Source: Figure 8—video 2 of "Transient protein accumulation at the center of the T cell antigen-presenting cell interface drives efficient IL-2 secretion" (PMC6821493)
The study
The authors image live primary mouse T cells as they meet antigen-presenting cells (APCs). They alter the localization of adaptor proteins (LAT, SLP-76, Grb2) by fusing them to extra protein domains, to ask what protein accumulation at the centre of the T cell:APC interface does.

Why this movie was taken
It is a representative example for one Grb2 fusion. A 5C.C7 TCR transgenic T cell (presumably wild type; the caption does not mention Itk deficiency) expresses Grb2 fused to the PKCθ V3 domain and GFP. It meets CH27 B cell lymphoma APCs loaded with 10 µM MCC peptide, with CD28 costimulation blocked by anti-CD80 plus anti-CD86 (10 µg/ml). APCs carry no GFP. Top: differential interference contrast. Bottom: matching top-down maximum projection of 3D GFP fluorescence, in rainbow false colour (blue low, red high). Spinning disk confocal, 37°C, one image every 20 s, played at two time points per second; file frames are repeated. No clock or scale bar is described.

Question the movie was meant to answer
Where is Grb2 V3-GFP in the T cell before and during contact with an APC, and does its distribution change over time?

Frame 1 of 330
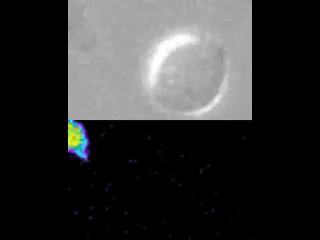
The system is a helper T cell about to search the surface of a B cell lymphoma for its antigen, and the two are still apart. The large round cell in DIC has no GFP signal, so it is the CH27 APC, presenting MCC peptide on MHC class II. The 5C.C7 T cell is only partly in the field, a GFP-positive cell more than half an APC diameter away.

When a 5C.C7 TCR binds this peptide–MHC, Lck activates ZAP-70 at the receptor, ZAP-70 phosphorylates LAT, and Grb2 docks on LAT's phosphotyrosines through its SH2 domain, bringing partners such as SOS. In other work, the PKCθ V3 domain directs PKCθ to the centre of the synapse. One line of work ties this to CD28 (PMC3425079); another found that V3 can shape localisation without CD28 engagement but not on its own (PMC3994095). Fusing V3 to Grb2 therefore asks whether the adaptor can be drawn to the interface centre, here with CD28's ligands CD80 and CD86 blocked.

For now Grb2 V3-GFP fills the visible cell body without a cap on the side facing the APC. Signal is highest in the interior and falls toward the margin, as expected for a largely cytosolic protein whose thin edge blurs into the background. The pointed extension at the cell's edge suggests a polarised, crawling T cell, though one frame cannot tell front from rear.

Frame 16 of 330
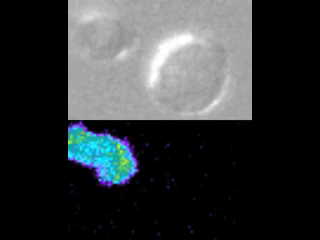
The T cell has closed most of the distance to the APC but has not visibly touched it, so the fusion is still being seen before contact. In a single 20 s acquisition step, the T cell's near edge advances by more than half an APC diameter while the APC stays put. That is fast for crawling, so medium flow or settling may have helped. A broad lobe now leads and a narrower part trails out of the field, consistent with a polarised, migrating cell, though the trailing part could belong to a second GFP-positive cell.

Grb2 V3-GFP still fills the body, now with a modestly richer band inside the leading lobe. The band lies behind the membrane and a gap remains to the APC, so TCR-driven docking on LAT is an unlikely cause. Cytoplasm gathered ahead of a nucleus that holds less fusion is the simpler explanation. The lower peak intensity probably reflects the changed shape or the part of the cell in view rather than protein loss.

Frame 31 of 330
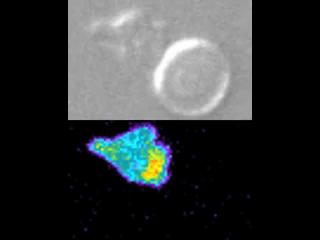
The T cell has now apparently made first contact with the APC. In one 20 s acquisition step its front reaches the APC margin, and the matching GFP and DIC outlines meet or slightly overlap along a flattened T cell face. The whole cell is now in view as one continuous outline tapering to a rear tail, so the second GFP-positive cell I raised earlier looks unlikely.

Grb2 V3-GFP has become clearly richer in the part of the T cell facing the APC, while the rest of the body stays low and only modest patches remain in the tail. TCR engagement can phosphorylate LAT within seconds, so early docking of Grb2, perhaps aided by V3, is plausible. However, the signal extends well into the cell, sits where a weaker band existed before contact, and could partly reflect cytoplasm piled up ahead of the nucleus. Whether it tightens at the interface centre and persists will help separate these explanations.

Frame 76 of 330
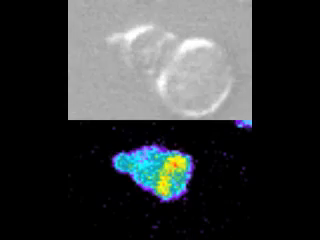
The T cell has converted first contact into a broad, spread couple, and the fusion now looks recruited to the interface. About 20 s after contact, Grb2 V3-GFP forms a dense band across nearly the full width of the T cell face, about 2.5 times the displayed level of the body, while the tail keeps only a modest patch. This brightening as contact widens favours docking on phosphorylated LAT over cytoplasm pile-up alone, though it does not show what V3 contributes.

The band is also deep, about a quarter of the cell's diameter. In other work with the same T cells and APCs, early signalling fills a transient actin-rich lamellum reaching micrometres behind the contact, and Grb2 partly moves into it from the centre (PMC4523204). That may be happening here, though a tilted contact could also deepen the band.

Over the next two acquisitions the band weakens, most clearly in its middle, leaving richer patches toward both ends instead of a single central cluster. Undocking, internalisation or simple rearrangement could explain this. Meanwhile, low-signal T cell cytoplasm extends beyond the band and overlaps the APC, probably a protrusion spreading over or under it. The persistent tail suggests the T cell has not yet fully rounded up.

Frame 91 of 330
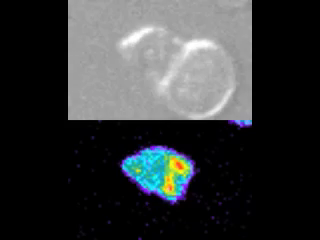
The T cell is pulling in its rear and settling against the APC, while the fusion condenses into brighter clusters at the interface. In one 20 s step, about 80 s after apparent contact, the knob-like tail is drawn in, leaving a blunter, shorter cell. In DIC the APC margin has straightened against the T cell. Actomyosin contraction as the crawling polarity collapses under TCR signalling probably drives this, though no cytoskeletal marker is shown.

Grb2 V3-GFP again peaks higher, in a large patch toward one end of the interface and a smaller one toward the other, joined by a weaker bridge. That rebound argues against a steady loss of LAT docking and favours redistribution among sites. No single central cluster has formed, so V3 is not yet visibly focusing Grb2 there, perhaps because CD28 engagement is blocked. A complete peripheral ring should project as a more even band, so discrete patches seem likelier. Low-signal cytoplasm still overlaps the APC, so a tilted contact remains possible.

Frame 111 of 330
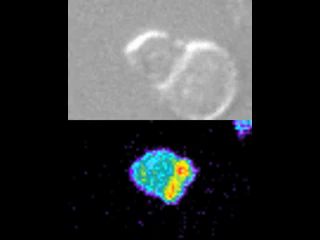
The T cell is rounding up and drawing its signalling face into a narrower, straighter synapse. About 100 s after apparent contact, a single 20 s step removes most of the remaining pointed rear, and the cell body becomes nearly round against the flattened APC margin. Crawling polarity has apparently given way to a stable couple, probably through actomyosin remodelling.

Grb2 V3-GFP now forms an almost continuous band parallel to the DIC interface, where before it lay in offset patches with a thin link. One patch has become more compact, while the other has stretched along the contact. Part of the low-signal cytoplasm on the APC side of the band has gone, so a lamella was probably being withdrawn, or the interface turned more edge-on; the latter could also sharpen the band.

The persistent enrichment above the cell body supports sustained docking, presumably on phosphorylated LAT. Two unequal maxima remain, so V3 has still not gathered Grb2 into one central cluster.

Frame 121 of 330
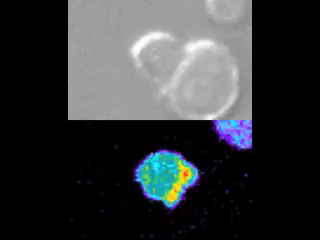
The couple is holding its synapse about 120 s after apparent contact, with adaptor recruitment maintained while its pattern tightens. The T cell is a little more compact in this 20 s step and stays against the flattened APC margin.

Grb2 V3-GFP still forms a band along the interface with two unequal maxima, but the band is shallower, now nearer a fifth of the cell's diameter. The deep early zone is probably starting to collapse toward the membrane, though a more edge-on view would look similar. The stronger patch peaks slightly lower and now stretches toward the nearby edge of the contact, while its link to the weaker patch looks more continuous. Docked complexes are probably still exchanging or moving along the membrane. Low-signal cytoplasm still bulges past the stronger patch, so some of the lamella probably remains there. V3 has not produced one central cluster.

A second GFP-positive cell, probably another T cell, is moving further into view; its edge first entered the field about 60 s after the contact. It shows low signal with no obvious cap in its visible part, as expected for an unengaged cell, but its contacts outside the field are unknown.

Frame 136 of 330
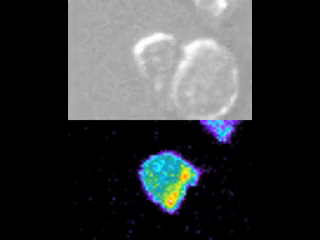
The couple persists about 140 s after apparent contact, but its signalling platform has shifted balance between two sites. In one 20 s step, the weaker Grb2 V3-GFP patch, near the far end of the interface from the second T cell, becomes the stronger, while the other fades. The linking band stays and the body remains low, so this looks like redistribution of docked fusion, with unbinding and rebinding as likely as sliding along the membrane. A focus shift or slight turning of the couple could also contribute. V3 has still not built a central cluster.

The T cell body now tapers toward the stronger patch, and the APC margin bulges again where it had looked flat. Cortical tension in the pair has probably changed, though the altered DIC texture hints at a focus shift. The earlier rounding up was therefore not a settled state.

The second GFP-positive cell has become pointed, suggesting a polarised, motile cell; its visible tip shows no cap.

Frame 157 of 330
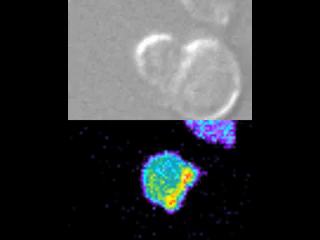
The synapse is holding about 160 s after apparent contact, but Grb2 V3-GFP has again shifted balance between its two sites. In one 20 s step the patch nearer the second T cell regains the higher, broader signal, while the far patch weakens slightly but persists. The previous shift was therefore a fluctuation rather than lasting relocation. Docked fusion is probably still exchanging at both ends, though small tilts of the couple could contribute. The link between them is narrower and lies closer to the APC, and still no central cluster has formed.

The T cell body has rounded up again and the APC margin has straightened, so the taper was transient, and changing cortical tension probably explains it. The cell body's modestly richer region away from the contact is probably cytoplasm beside a lower-signal nucleus.

The second GFP-positive cell has moved further into view with a broader edge, low signal and no cap in its visible part.

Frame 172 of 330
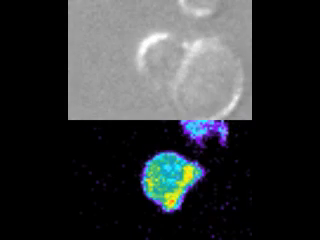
The couple is holding about 180 s after apparent contact, but the synapse now concentrates Grb2 V3-GFP less strongly. In one 20 s step the patch nearer the second T cell loses its peak and becomes a more uniform block, while the far patch keeps a smaller maximum. Neither patch gains, the cell body rises slightly and the cell's overall signal does not fall, so bleaching is unlikely. Net undocking into the cytoplasm, perhaps with declining LAT phosphorylation, fits better than transfer between patches, though a focus change could contribute. The interface now stands about 1.6 times above the body on the display scale, against about 1.8 in the previous acquisition and 2.5 soon after contact. The thin link persists, still without a central cluster.

The T cell's side opposite the APC now carries a small richer streak inside its margin. It lies in the region I attributed to cytoplasm beside the nucleus, which remains the simplest reading; a vesicle or distal-pole pool is possible.

The T cell still extends low-signal cytoplasm into a point past the near patch, probably a lamella along the APC. The second GFP-positive cell has reshaped its edge into two thin projections, consistent with active protrusion or retraction.

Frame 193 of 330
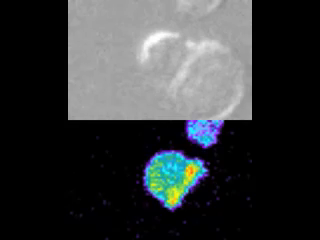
The couple keeps its synapse about 200 s after apparent contact, and one signalling site recovers strength it had just lost. In one 20 s step, the patch nearer the second T cell regains a compact Grb2 V3-GFP peak, while the far patch dims slightly and keeps a small maximum. Rapid exchange of docked fusion between sites, or with the cytoplasm, fits this return, though a tilt could contribute. The recovery is local: the band as a whole stands only slightly further above the body than 20 s ago and well below its level in the first minute, so a slow net loss of docking remains possible beneath the fluctuation. The band joining the patches persists, again without a central cluster.

The T cell's richer streak opposite the APC has dispersed, so it was not a stable structure, although the broader region there stays modestly rich. Beside the near patch, the T cell outline is now notched where the body meets the low-signal lamella, which probably still spreads along the APC.

The second GFP-positive cell has lost its two thin projections and shows a blunt lobe, consistent with active edge remodelling. Its visible part still has no strong cap.

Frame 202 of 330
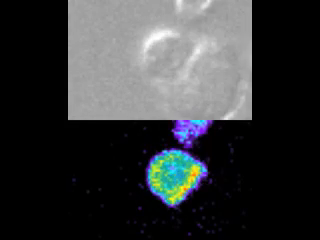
The T cell has flattened its contact with the APC, and Grb2 V3-GFP is now spread along it as a thin layer instead of being held mainly in two end patches. In one 20 s step, about 220 s after apparent contact, the notch in the T cell outline fills and most of the low-signal lamella disappears, leaving a small tip. The band is now only about a seventh of the cell's diameter deep, where it reached about a quarter soon after contact. In other work with these T cells and APCs, deep lamellal signalling is largely confined to the first three minutes and the interface then flattens (PMC4523204), so the T cell has probably dissolved a similar zone. The changed DIC texture suggests a focus shift, however, and a more edge-on view would also thin the band.

The near patch loses its broad peak while the link between patches strengthens. The far maximum now lies inward from the contact's end, so the two small peaks are closer together. Docked fusion has probably redistributed along the membrane, but this is not yet central clustering.

The lower-signal area inside the body, bordered by a richer arc opposite the APC, fits a nucleus surrounded by cytoplasm. The second GFP-positive cell extends a thin, low-signal tip toward the T cell, with no visible cap.

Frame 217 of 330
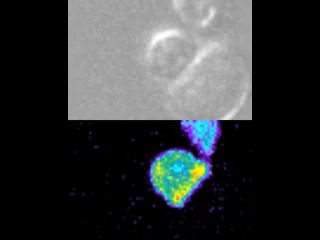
The couple has widened its synapse about 240 s after apparent contact, and Grb2 V3-GFP has moved back toward both ends. In one 20 s step, the DIC interface becomes longer and straighter. The near patch grows broader and reaches closer to the contact edge, while the far maximum shifts outward to its end, leaving the middle weaker. The inward shift seen last time was therefore transient, and V3 has still not established a central cluster. Exchange of docked fusion or movement with the spreading membrane could explain this, although a tilt or focus change could contribute.

The T cell is notched again beside the near patch, so its edge is still being remodelled.

The second GFP-positive cell has advanced as a tapered front whose tip now meets or overlaps the first T cell's edge in projection. It may be probing that cell or the APC. Its modestly richer tip could simply be thicker cytoplasm, and there is no strong cap to indicate TCR engagement.

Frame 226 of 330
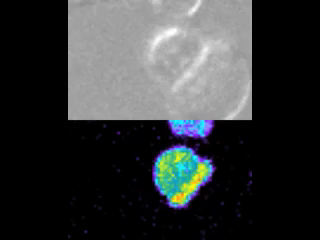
The couple holds its synapse about 260 s after apparent contact, and Grb2 V3-GFP now lines it more evenly, again bridging the weak middle. In one 20 s step, the near patch loses its broad block and narrows, with its small maximum now lying inward from the contact edge. The far patch broadens at its own end. Docked fusion has probably exchanged or moved along the membrane again, although a more edge-on view could also thin the band. Two maxima remain, so V3 has still not produced one central cluster.

The T cell's notch beside the near end has deepened, leaving a lip of the contact projecting past the rounded body. The APC margin now bends at that end, so the synapse edge is still being remodelled. The cytoplasm around the presumed nucleus is modestly richer opposite the APC, without forming a distal cap.

The second GFP-positive cell has withdrawn its tapered front and shows a blunt edge separated by a gap. Any touch was brief, consistent with probing without stable engagement.

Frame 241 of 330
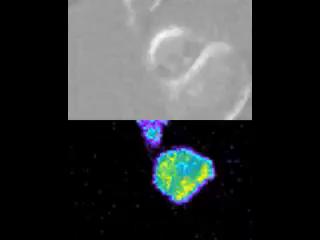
The couple stays together about 280 s after apparent contact, but its synapse concentrates Grb2 V3-GFP less sharply. In one 20 s step both interface maxima weaken, and they are now only slightly richer than the cytoplasm opposite the APC. The near patch (at the end the second T cell first approached) shrinks to a thin strip along the membrane, while the far patch reaches deeper into the cell. Patch peaks have dipped and returned before, but this dip sits on a longer trend: contrast between the interface and the body has fallen from about 2.5-fold soon after contact to about 1.4-fold, as the body filled in while the cell's overall signal held. Net undocking from LAT into the cytoplasm is the likeliest cause; internalised signalling complexes or the cell's more compact shape could add to the body. The signal remains uneven, without a central cluster.

The T cell has filled its notch and become more angular, drawing body and contact edge into one outline, while the APC margin curves at the near end. Cortical remodelling therefore continues.

The second GFP-positive cell now points a narrow, low-signal front at the first T cell's side away from the APC, with a faint thread that may touch it. This suggests renewed probing, and no cap is visible.

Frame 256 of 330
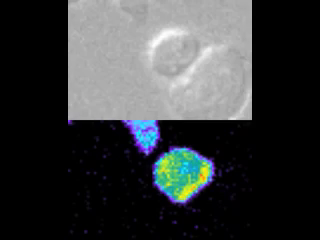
The couple has rebuilt one adaptor patch at its synapse about 300 s after apparent contact, without regaining its earlier contrast. In one 20 s step, the near patch of Grb2 V3-GFP regains a compact maximum on its inward side. The far patch draws back from the cell interior into a narrow strip along the contact. Renewed local docking on phosphorylated LAT could explain this, although a more edge-on view could also sharpen the band. The band as a whole still stands only about 1.4 times above the body, so the peak's return is a local fluctuation on top of the slow loss of enrichment rather than a reversal of it. A weaker gap still separates the patches, so V3 has not built one central cluster, and cytoplasm opposite the APC stays modestly rich.

The T cell body is a little rounder and the interface straighter at the near end, but the changed DIC texture suggests a focus shift.

The second GFP-positive cell has lost the faint thread and now advances a broader, tapered front. It stops short of the first T cell, with no cap, consistent with continued probing.

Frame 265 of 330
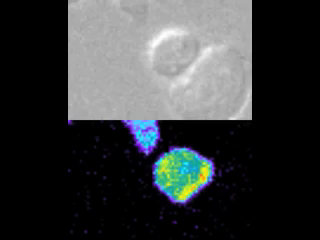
No new biology can be read here. The T cell, the APC and the second GFP-positive cell keep the same outlines, and Grb2 V3-GFP keeps the same two interface maxima with the weaker gap between them. Because file frames are repeated and even the fine signal texture is unchanged, this is almost certainly the same 20 s acquisition, still about 300 s after apparent contact.

The stillness therefore does not show that the synapse has stabilised or that docked fusion has stopped exchanging. Whether the restored near patch persists, and whether the second cell's front goes on to touch the couple, remains open until the next acquisition.

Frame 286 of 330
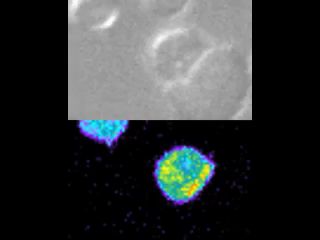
The couple keeps its synapse through about 340 s after apparent contact, while its Grb2 V3-GFP enrichment shifts toward the far patch. Over two acquisitions, that patch's maximum moves inward from the contact edge and then strengthens into a short ridge, while the near patch persists as a thin strip without its earlier peak. Exchange of docked fusion probably continues, although tilt could contribute. The ridge is closer to the middle but still off-centre, and the two patches remain, so this is not yet stable central clustering.

The T cell's cytoplasm opposite the APC is now richer than at any earlier time since contact, and the interface as a whole stands only about 1.3 times above the body, its lowest contrast so far. Much of the fusion is therefore undocked or held elsewhere in the cell. The T cell also briefly extends a small, low-signal protrusion along the APC at the far end, then withdraws it and rounds its outline.

The second GFP-positive cell shifts its body away, leaving a thin projection toward the couple that then shortens to a small point, more like a retracting process than engagement. It shows no cap. Another cell, with no GFP signal, enters in DIC close to the couple's T cell side; it could be an APC or a T cell without the fusion.

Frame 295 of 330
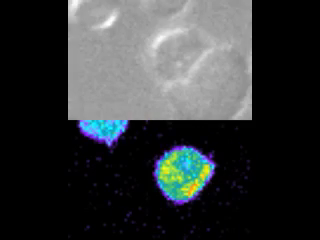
No new biology can be read here. The T cell, the APC, the second GFP-positive cell and the fine texture of the Grb2 V3-GFP signal are all unchanged, so this is almost certainly the same acquisition, still about 340 s after apparent contact. It cannot show whether the off-centre ridge in the far patch is stable or has stopped exchanging fusion with the cytoplasm.

One point helps in reading the pattern. A maximum projection does not add signal through the cell, so extra thickness should brighten a patch only weakly, through blur. The interface maxima, and the richer pool opposite the APC, therefore more likely reflect real local concentration of the fusion, although focus could still affect them.

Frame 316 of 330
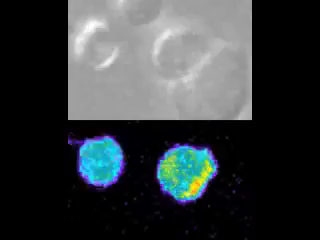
The couple keeps its synapse through about 380 s after apparent contact, and Grb2 V3-GFP now favours the interface somewhat more clearly over the rest of the T cell. Over two acquisitions the far patch broadens and its maximum moves slightly inward, closer to the contact midpoint, while the near strip joins it in a nearly continuous band. The richer pool opposite the APC weakens but remains, and interface contrast rises from about 1.3-fold to 1.5-fold, still well below its early value. Some undocked fusion may have been recaptured by phosphorylated LAT, though a focus change could contribute. The maximum stays off-centre within an elongated band, so there is still no compact central cluster, and nothing here shows whether V3 caused the inward shift.

The T cell pushes out a low-signal lobe at the near end, again notching its outline, so its contact edge is still being remodelled.

The second GFP-positive cell is already round when most of it comes into view, then moves fully into the field with a thin process probably trailing from the side away from the couple. It has no cap and remains separated from the couple, as expected for an unengaged T cell. The GFP-negative cell lies close beside the first T cell in DIC, without visibly disturbing the synapse.

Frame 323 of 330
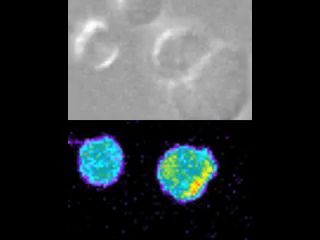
No new biology can be read here. Both T cells and the APC keep the same outlines, and Grb2 V3-GFP keeps the same off-centre maximum within its nearly continuous interface band. The fine texture only sharpens with compression, so this is almost certainly the same acquisition, still about 380 s after apparent contact, and it cannot show whether the inward shift will last.

The single acquisition does offer a useful comparison. The separated second T cell carries the fusion almost evenly through its body, without a cap, whereas the engaged cell concentrates it along the APC contact and keeps a second, weaker pool opposite the APC. That fits recruitment driven by engagement, although the second cell is also dimmer and may express less fusion.

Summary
A helper T cell reads peptide–MHC on an APC through its TCR. In other work, the resulting LAT phosphorylation gives Grb2 docking sites, so a cytosolic adaptor becomes concentrated at the contact. Here the T cell starts about 40 s before apparent contact, with Grb2 V3-GFP through its visible body. It crosses the gap within 40 s, and by about 20 s after contact the fusion forms a dense band across the interface, about a quarter of the cell's diameter deep and about 2.5 times the displayed body level. Between about 80 and 120 s the T cell draws in its tail and rounds against a flattened APC margin, exchanging crawling polarity for a stable couple, probably through actomyosin remodelling. The couple then holds until about 380 s while its edges keep changing shape. Two things happen to the band. Its patches gain and lose strength between 20 s acquisitions. More slowly, it thins to about a seventh of the cell's diameter by 220 s, and its contrast with the body declines to about 1.3-fold at 340 s as the body fills in, recovering slightly to about 1.5-fold by 380 s. Overall cell signal stays nearly constant after rounding, so redistribution fits better than bleaching.

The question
The movie answers this partly. Before contact (frames 1 and 16), Grb2 V3-GFP fills the visible body without a cap, though part of the cell is out of view. At contact it enriches toward the APC (frame 31), then forms a deep interface band (shown by about 20 s, before frame 76). Its distribution does change: two unequal patches dominate (frames 111, 193 and 256), their balance shifts repeatedly, the band becomes thinner and less enriched over the body, and the last acquisition (frames 316 and 323) shows one off-centre maximum in a nearly continuous band. I saw no stable, compact central cluster. In companion movies, one LAT V3-GFP cell under the same blockade holds a compact central cluster, whereas a Grb2-GFP cell under full stimulus also shows broad, off-centre patches whose enrichment declines. Single cells cannot settle what V3 contributes, the false-colour scale gives only approximate ratios, and tilt or focus may alter the pattern.

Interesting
1. The early band is deep and then thins (about 20 s after contact to frame 202). In the same T cell and APC system, signalling fills a transient actin lamellum mainly in the first three minutes, with Grb2 partly moving into it from the centre (PMC4523204). I am fairly sure of the thinning and moderately sure of this cause. Imaging F-actin beside the fusion in full 3D would separate it from tilt.

2. The synapse's two adaptor patches trade strength within 20 s (frames 121 to 157). Docked complexes may exchange rapidly between signalling sites. I am moderately sure of the fluctuation, less of its cause. Photobleaching one patch during faster 3D imaging, with a membrane marker, would separate exchange from tilt.

3. The engaged T cell builds a richer pool opposite the APC (clear from frame 202, strongest at frame 286). It could be cytoplasm beside the nucleus, vesicles or a distal-pole complex; a ZAP-70 activity reporter built from Grb2's SH2 domain and a LAT peptide also often accumulated opposite the synapse in other work (PMC2211399). I am fairly sure of the pool and unsure of its identity. Nuclear, endosomal and ezrin markers, with free GFP as a volume control, would test this.

4. The T cell extends low-signal cytoplasm past the band near one contact edge (frames 111 and 193). This may be a local lamella probing the APC where TCR signalling is weak. I am moderately sure it is a protrusion. Imaging F-actin and phospho-LAT, with and without Arp2/3 inhibition, would test this.

